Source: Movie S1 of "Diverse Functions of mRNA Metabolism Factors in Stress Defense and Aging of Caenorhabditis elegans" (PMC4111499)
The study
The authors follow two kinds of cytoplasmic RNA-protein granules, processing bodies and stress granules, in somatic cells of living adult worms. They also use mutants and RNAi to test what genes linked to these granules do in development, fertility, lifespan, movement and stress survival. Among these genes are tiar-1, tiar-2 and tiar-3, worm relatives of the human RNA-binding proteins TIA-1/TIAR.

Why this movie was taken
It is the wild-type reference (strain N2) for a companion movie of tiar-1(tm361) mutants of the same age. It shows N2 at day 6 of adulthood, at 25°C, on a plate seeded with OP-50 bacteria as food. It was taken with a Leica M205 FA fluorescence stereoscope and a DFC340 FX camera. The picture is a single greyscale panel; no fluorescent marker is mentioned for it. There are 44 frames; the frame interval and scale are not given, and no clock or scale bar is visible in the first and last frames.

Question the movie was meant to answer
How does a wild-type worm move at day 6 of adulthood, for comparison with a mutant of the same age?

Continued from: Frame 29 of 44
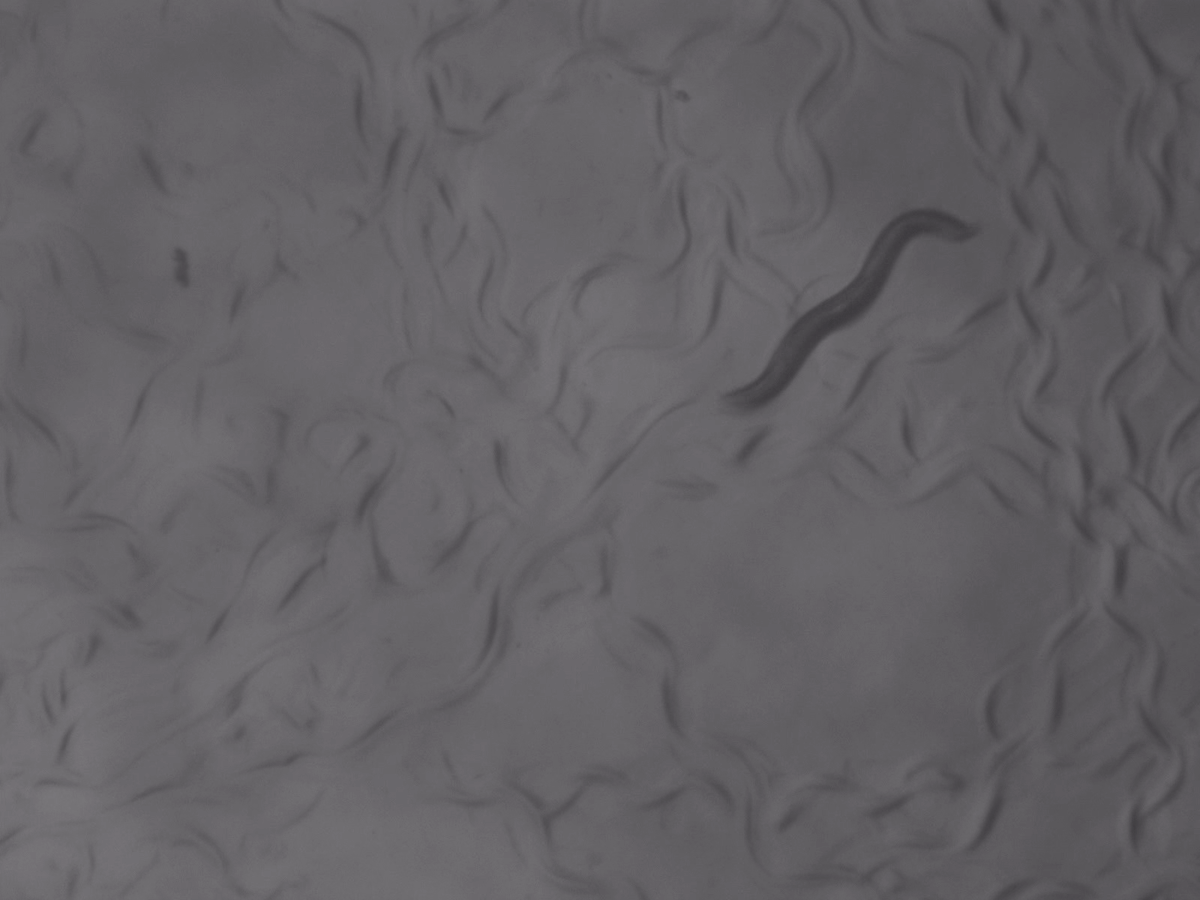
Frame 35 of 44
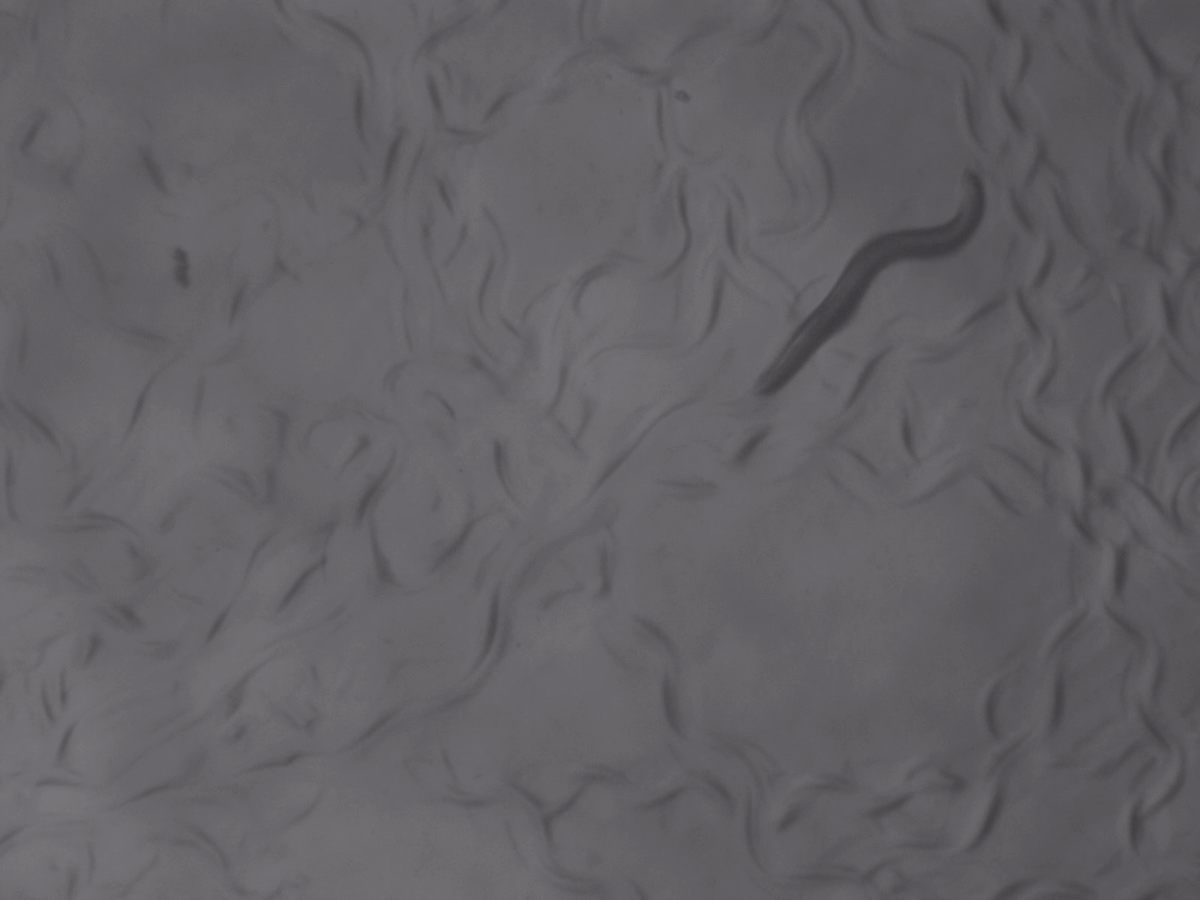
The head circuit has switched sides again while the previous bend passes backward into the body. The arch opens by frame 30, the tip turns the opposite way at about frame 31, and from frame 33 the head curls into a deep hook. Muscles on that new inner side are probably shortening while their opponents relax. Head switches near frames 9, 15, 23 and 31 suggest a fairly regular rhythm of six to eight frames, so a slower rhythm does not explain the continued slow crawling.

Slip now looks important. The arch moves back by roughly a quarter of a body length along the worm, but the tail advances only about 11%; the arch itself slides back over the agar by a similar amount. The anterior body shifts sideways inside its earlier arch instead of following it, so about half of the wave's motion yields no travel.

The rear half is almost straight, because the deep old bend has run off the tail and the two shallow ones behind the arch have flattened further. With little curve there to push against the agar, the front may lose its purchase. The rear was just as straight near frame 5, right before the fastest crawling, so a straight rear is not by itself a sign of failing muscle. Weak motor drive, muscle decline and a passing behavioural change all remain possible.

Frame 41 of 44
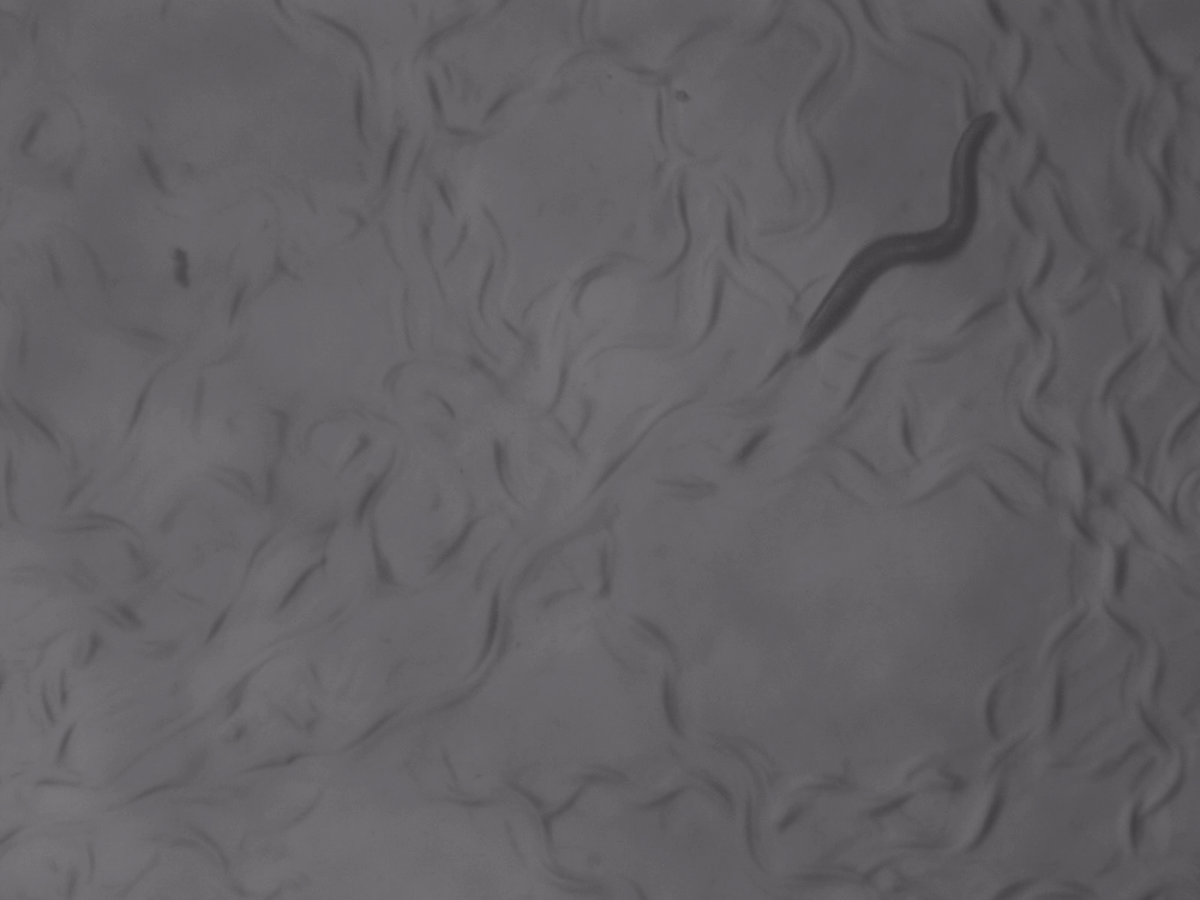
The worm regains grip and picks up speed. The tail advances about 17% of a body length in six frames, up from 11%; the quickest steps come after frame 38, and the average matches the opening frames though not the fast bout of frames 7 to 11. The arch stays nearly fixed on the agar and moves back along the body only slightly more than the body advances, so there is little slip at mid-body.

The head hook opens into a firm neck bend as the body moves forward and the wave passes backward. The tip first turns the opposite way at frame 39, straightens for a frame, and turns again by frame 41, probably as the muscles on the two sides exchange activity. This comes about eight frames after the last switch, so the head rhythm is steady.

The arch now enters the rear half still clearly bent, holding its angle as it goes, so not every wave fades toward the tail. The quickening also suggests that the slower pace was at least partly behavioural or due to poor grip, rather than only fixed age-related decline. The lengthening groove behind the tail is its fresh track.

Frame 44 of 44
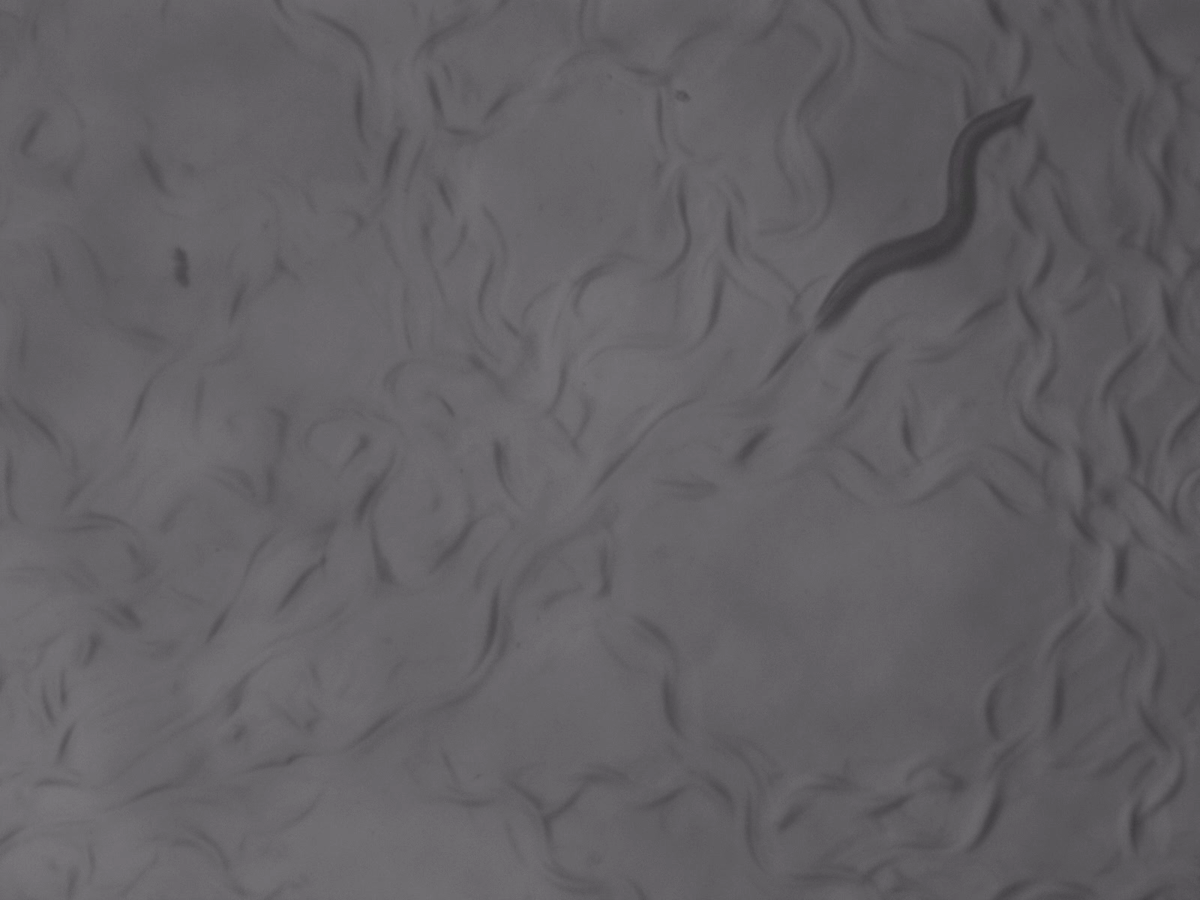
The worm keeps crawling forward, and its motor circuit carries the newest half-wave into the neck. Muscles on the new inner side probably shorten and recruit neighbours behind them, turning the slight tip deflection into a clear neck bend. Near frame 43 the extreme tip seems to dip further and then extend along the line of travel. This looks like a small foraging-like swing, though an old groove beneath the tip blurs its outline.

The tail advances about 9% of a body length in three frames, nearly 3% per frame, so the quicker pace of the last few frames is kept but stays below the peak of frames 7 to 11. The older arch has moved into the rear third of the body with its angle almost unchanged, so this bend, too, is passing toward the tail without fading. The mid-body bend holds its place but opens slightly, so grip is good without being perfect.

Over the movie, this day-6 wild-type worm keeps rhythmic head switching, alternating bends and sustained forward travel of about one body length. Two quicker bouts stand out from a slower pace, with no reversal. That is a working baseline, but from a single animal and without a timescale.

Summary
A *C. elegans* adult crawls by alternately contracting dorsal and ventral body-wall muscles. From other work, cholinergic motor neurons excite one side while GABAergic neurons relax the other, and stretch feedback helps pass bends backward. Bends that grip the agar turn this wave into forward travel.

This day-6 worm moved forward throughout, its tail advancing about one body length in 44 frames. It began at about 2% of a body length per frame, roughly doubled that in frames 7 to 11, and fell back to about 2% from frame 15. The head muscles switched sides near frames 9, 15, 23, 31 and 39 to 41, each time seeding a new bend. Two of these bends, begun near frames 9 and 15, flattened as they travelled back, while an older, deeper one still curved the tail at frame 29. By frame 35 the rear half was nearly straight and the front bends slipped, so only about half of the wave became travel. From frame 38 grip and speed rose again, to about 3 to 4% per frame. No reversal or lasting pause was seen.

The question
The movie answers the question partly. At day 6, this wild-type worm moves by coordinated, sustained forward undulation, laying down regular head bends that travel along the body. Frames 7 to 11 and 38 to 43 show fast crawling with little slip; frames 15 to 29 show slow crawling with closely spaced bends, the newer ones shallow; frames 29 to 35 show slow crawling with marked slip.

That is a clear qualitative baseline for the *tiar-1* mutant. In the companion movie, two mutant worms shift their body centre by no more than about 5% of a body length in 43 frames, against about 100% here, but the frame interval is unknown and their lawn looks different. Speed and bending rate cannot be stated in real units. With one wild-type animal and no young worm, the movie cannot show how typical this is, how much ability age has removed, or how much of the contrast is due to *tiar-1*.

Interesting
First, speed changed more than head rhythm. The neck bend reversed every seven to eight frames throughout, while travel varied about twofold. The spacing of bends changed instead: each half-wave spanned about 30% of the body in the fast bouts and about 15 to 26% in the slow stretches, including the opening frames. Stride length and grip, rather than the head oscillator, may set speed here. I am moderately confident, given so few cycles. Tracking curvature and slip in many worms, on agar of different stiffness, would test it.

Second, bend strength varied from wave to wave. Two waves faded before the tail, yet waves before and after them kept their angle into the rear half. That argues against fixed posterior muscle loss as the sole cause and suggests varying motor drive, perhaps a food response. My confidence is low to moderate. Calcium imaging of posterior motor neurons and muscles, on and off food and at several ages, could separate these.

Third, small head swings rode on the slower crawling rhythm (clearest in frames 24 to 28; frame 43 is uncertain). They may be foraging movements retained with age. My confidence is low, because the swings are as fast as the frames can sample. Faster, closer imaging of the head, with RMD neurons silenced, would test this.

